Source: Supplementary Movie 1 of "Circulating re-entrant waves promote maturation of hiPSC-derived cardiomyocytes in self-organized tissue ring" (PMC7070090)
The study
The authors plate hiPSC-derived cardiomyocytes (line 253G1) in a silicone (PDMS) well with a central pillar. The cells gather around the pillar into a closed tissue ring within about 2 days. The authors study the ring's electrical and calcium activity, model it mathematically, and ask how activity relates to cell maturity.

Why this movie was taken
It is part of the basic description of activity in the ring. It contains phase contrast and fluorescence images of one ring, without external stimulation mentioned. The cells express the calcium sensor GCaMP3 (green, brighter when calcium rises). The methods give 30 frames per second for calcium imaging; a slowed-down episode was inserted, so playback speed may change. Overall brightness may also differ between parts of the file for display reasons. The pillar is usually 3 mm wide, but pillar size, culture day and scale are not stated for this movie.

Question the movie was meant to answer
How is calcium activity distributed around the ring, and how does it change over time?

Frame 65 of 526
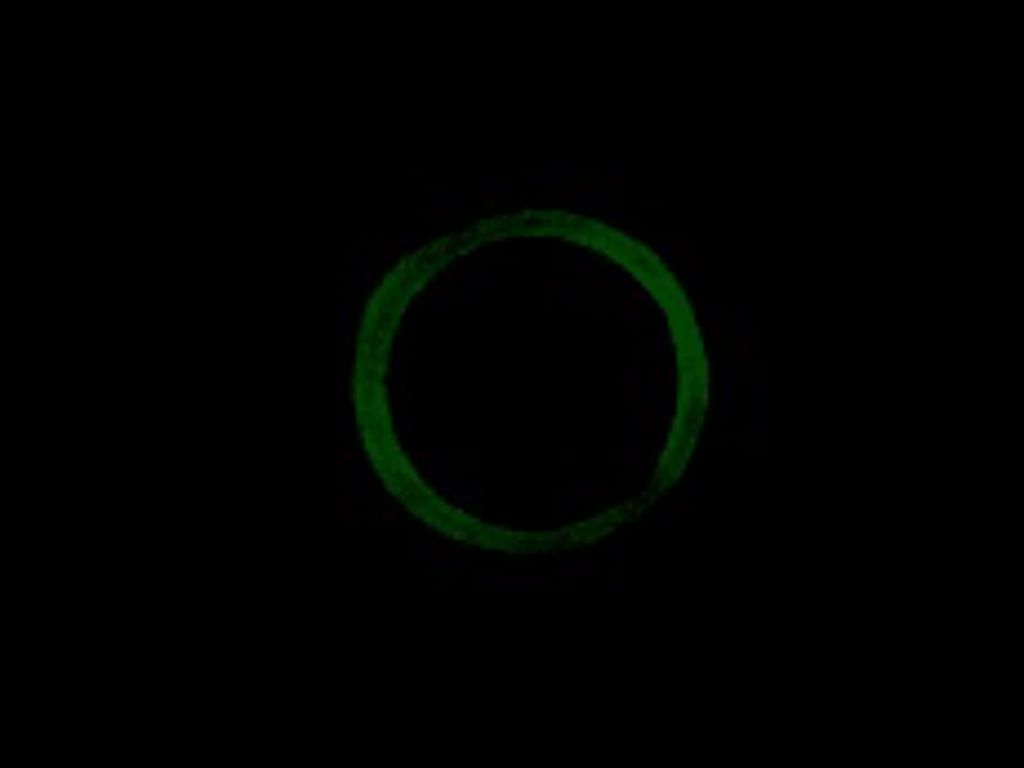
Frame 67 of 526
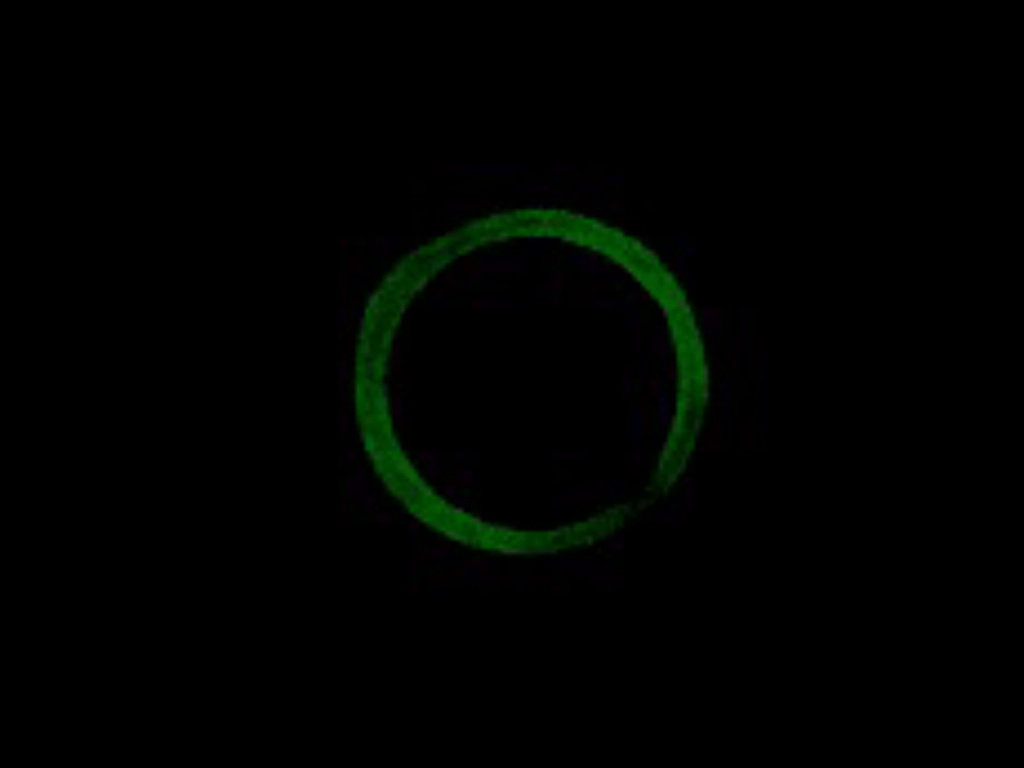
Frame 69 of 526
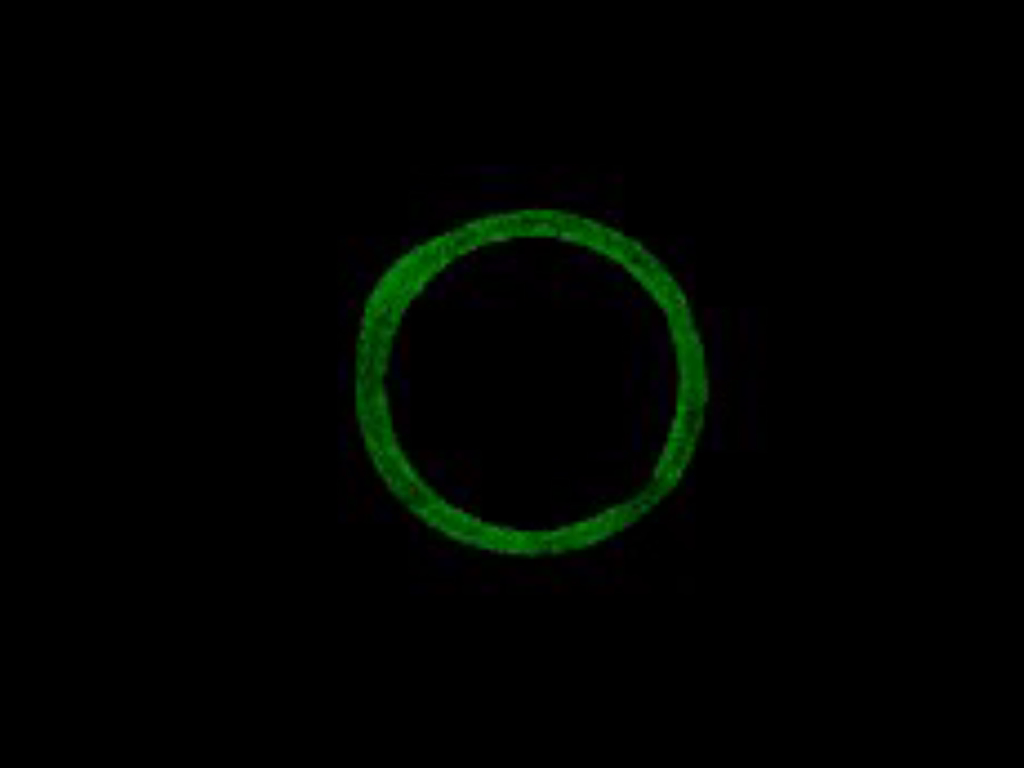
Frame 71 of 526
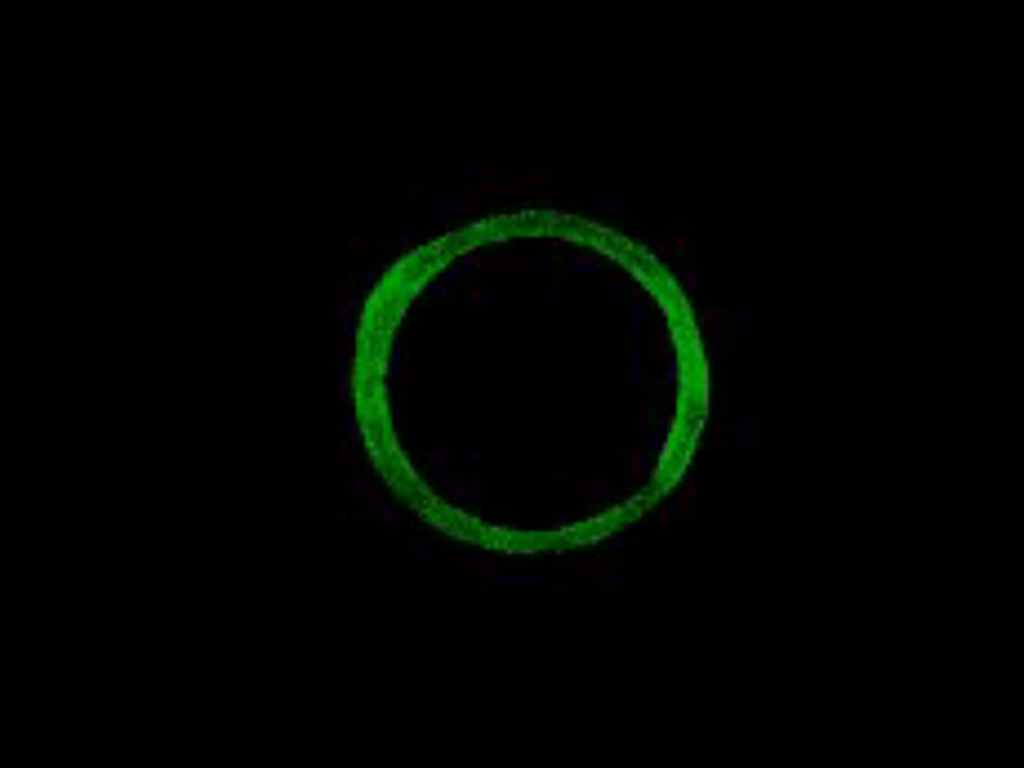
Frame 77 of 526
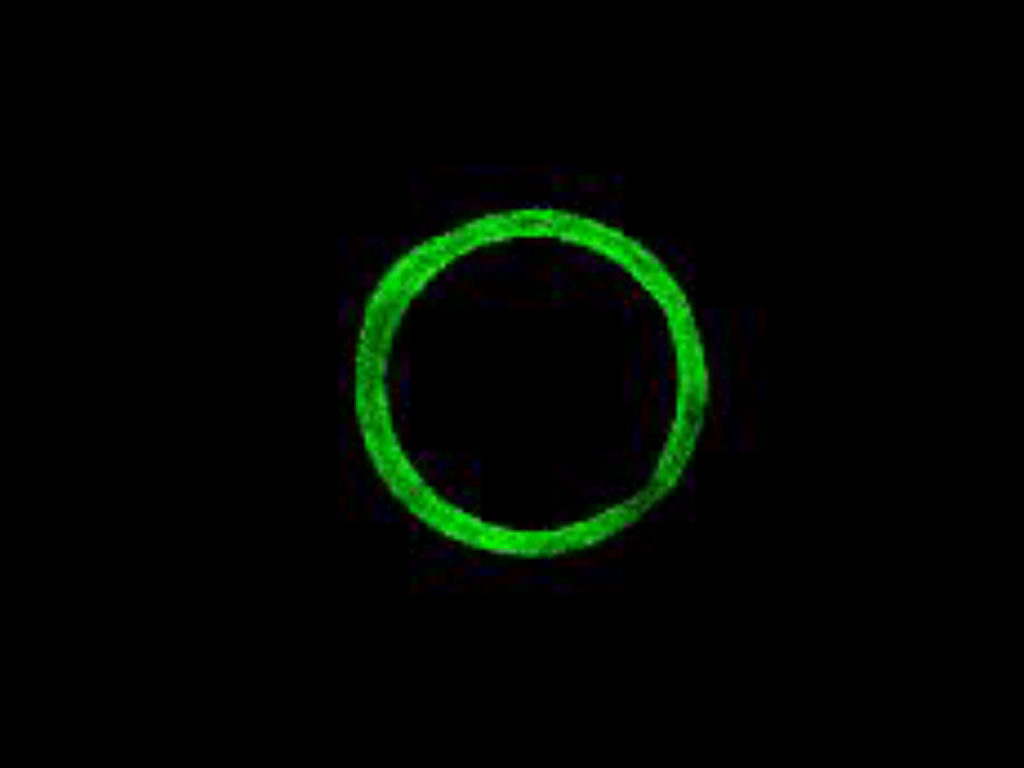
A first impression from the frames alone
Two co-rotating waves share one loop and stay evenly timed through uneven tissue. Seen: two calcium crests on opposite sides turn anticlockwise. After about 8.3 normal-speed frames the pattern nearly repeats with the waves' places swapped (frames 79 and 87, 463 and 521). No merging, loss, reversal or beat-to-beat alternation is seen across the long unbroken run from about frame 255 to 522. Near-identical swapped patterns mean the interval from wave A to B nearly equals that from B to A, although the band varies in width and baseline signal. By eye the two troughs are not always exactly opposite in angle (for example 115, 459 and 485), so the waves may be even in time but not in arc. Established: in cardiac rings, slower conduction in incompletely recovered tissue can even out wave spacing. Inference: that mechanism may hold the pair in a stable two-wave state, one of several the same ring could support. The movie shows neither how the pair arose nor a perturbation.

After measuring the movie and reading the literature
Two waves chase evenly around heart-tissue rings
In 2 of 2 rings of lab-grown human heart cells that carried two circling calcium waves, the waves reached each point at nearly equal intervals although they were not always exactly opposite each other; what keeps them even was not tested.

The test that would prove the proposed mechanism, disturbing one wave and watching spacing recover, is absent from the footage. What can be shown is the state itself, in 2 of 2 independent two-wave rings.

In movie 1, two anticlockwise calcium bands persist without merging, reversal or loss. The file is edited: its first normal-speed part and the slow episode replay frames from the main run, leaving 32 independent beats, or 16 turns. A-to-B and B-to-A intervals differ by at most 0.17 frame of an 11-frame beat, without a consistent sign. A ring-wide test finds no signal at half the beat frequency. Using the file's own frame number as clock, so that the waves cannot bias it, gives the same result, and an artificial inequality of 1% is detected. The second ring, movie 5 sample 3, is even within about 2-3%. Movie 2's two-wave ring is the same recording as movie 1 and is not counted.

The waves are even in time but not in arc. Fronts are 163-197 degrees apart in movie 1 and 160-200 in movie 5, and the pattern repeats in both halves of each run. Apparent speed varies about 1.5-fold per 30 degrees in movie 1. One cruder analysis did not reproduce that speed map well, and local differences in calcium waveform could contribute.

Evenness is not automatic. One patient with two waves in an atrial loop had 210 and 225 ms intervals; another had equidistant waves that an ectopic beat turned into 258/209 ms. The natural explanation is that a wave entering better-rested tissue runs faster and closes a long gap. The paper's averages have the right sign, but they compare different rings and the slope is uncertain. Inherited spacing, or selection of regular clips, remains possible with two rings. A fixed pacemaker is unlikely: no launch site is seen, and its period would have to equal half the travel time.

The paper shows the two waves, opposed fronts, a regular trace and simulated even pairs; its voltage and field-potential supplements contain no comparison of alternate intervals. The companion model assumes equal intervals. What is new is a measured limit and the time/arc distinction in two rings, a modest addition to known double-wave re-entry. A single timed stimulus that shifts one wave, followed for two or three turns, would decide the mechanism.

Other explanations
(a) No active equalisation; even spacing inherited from how the waves formed, or the clips were selected for regularity: about 22%. For: no recovery seen, n=2. Against: both rings are even within a few per cent.
(b) Fixed pacemaker with one-way block: about 6%. For: would also give equal intervals; phase noise of 0.05-0.07 cycle per 3 degrees limits the search for a small launch site. Against: no launch or collision site seen, and its period would have to equal half the travel time; the authors argue against focal points.
(c) Evenness produced by editing, frame skipping or my clock: about 3%. Against: a clock independent of the waves gives the same answer and detects injected inequality.
(d) Locking by calcium dynamics rather than conduction: about 4%, not testable here.

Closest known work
Nearest: PMC11165273 (opened, passages): human double-wave atrial flutter, equidistant, regular 230 ms; an ectopic beat gave alternating 258/209 ms. Same: two evenly timed waves on one loop. Differs: patient atrium.
PMC7031392 (opened): companion model of these rings; restitution, stability and calculated spacing, with Eq. 4 assuming equal intervals. Differs: no measured inequality or arc map found in what I read.
PMC8226329 (opened, passages): human double wave with unequal 210/225 ms, so evenness is not automatic.
PMC10850789 (opened, passages): related 2D closed-loop tissue; no spacing analysis in the passages read.
Left as new: only the measured limit on inequality, and the even-time/uneven-arc distinction, in 2 hiPSC rings.

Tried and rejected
Movie 2 as a replicate (same footage). Replayed frames 71-137 and 138-253 as extra data. Decay of unevenness in sliding windows: no trend, so no rate. Movie 4 as a record of equalisation: states are cut apart. First movie 5 masks were off-centre, redone. Movie 5's initial state gave no readable waves and was not redone. The cruder speed map of a check (movie 1 split-half r=0.21) was replaced by the harmonic fit of a check. An earlier figure of 1.7-fold speed variation (3-degree bins) is narrowed to 1.5-fold per 30 degrees.

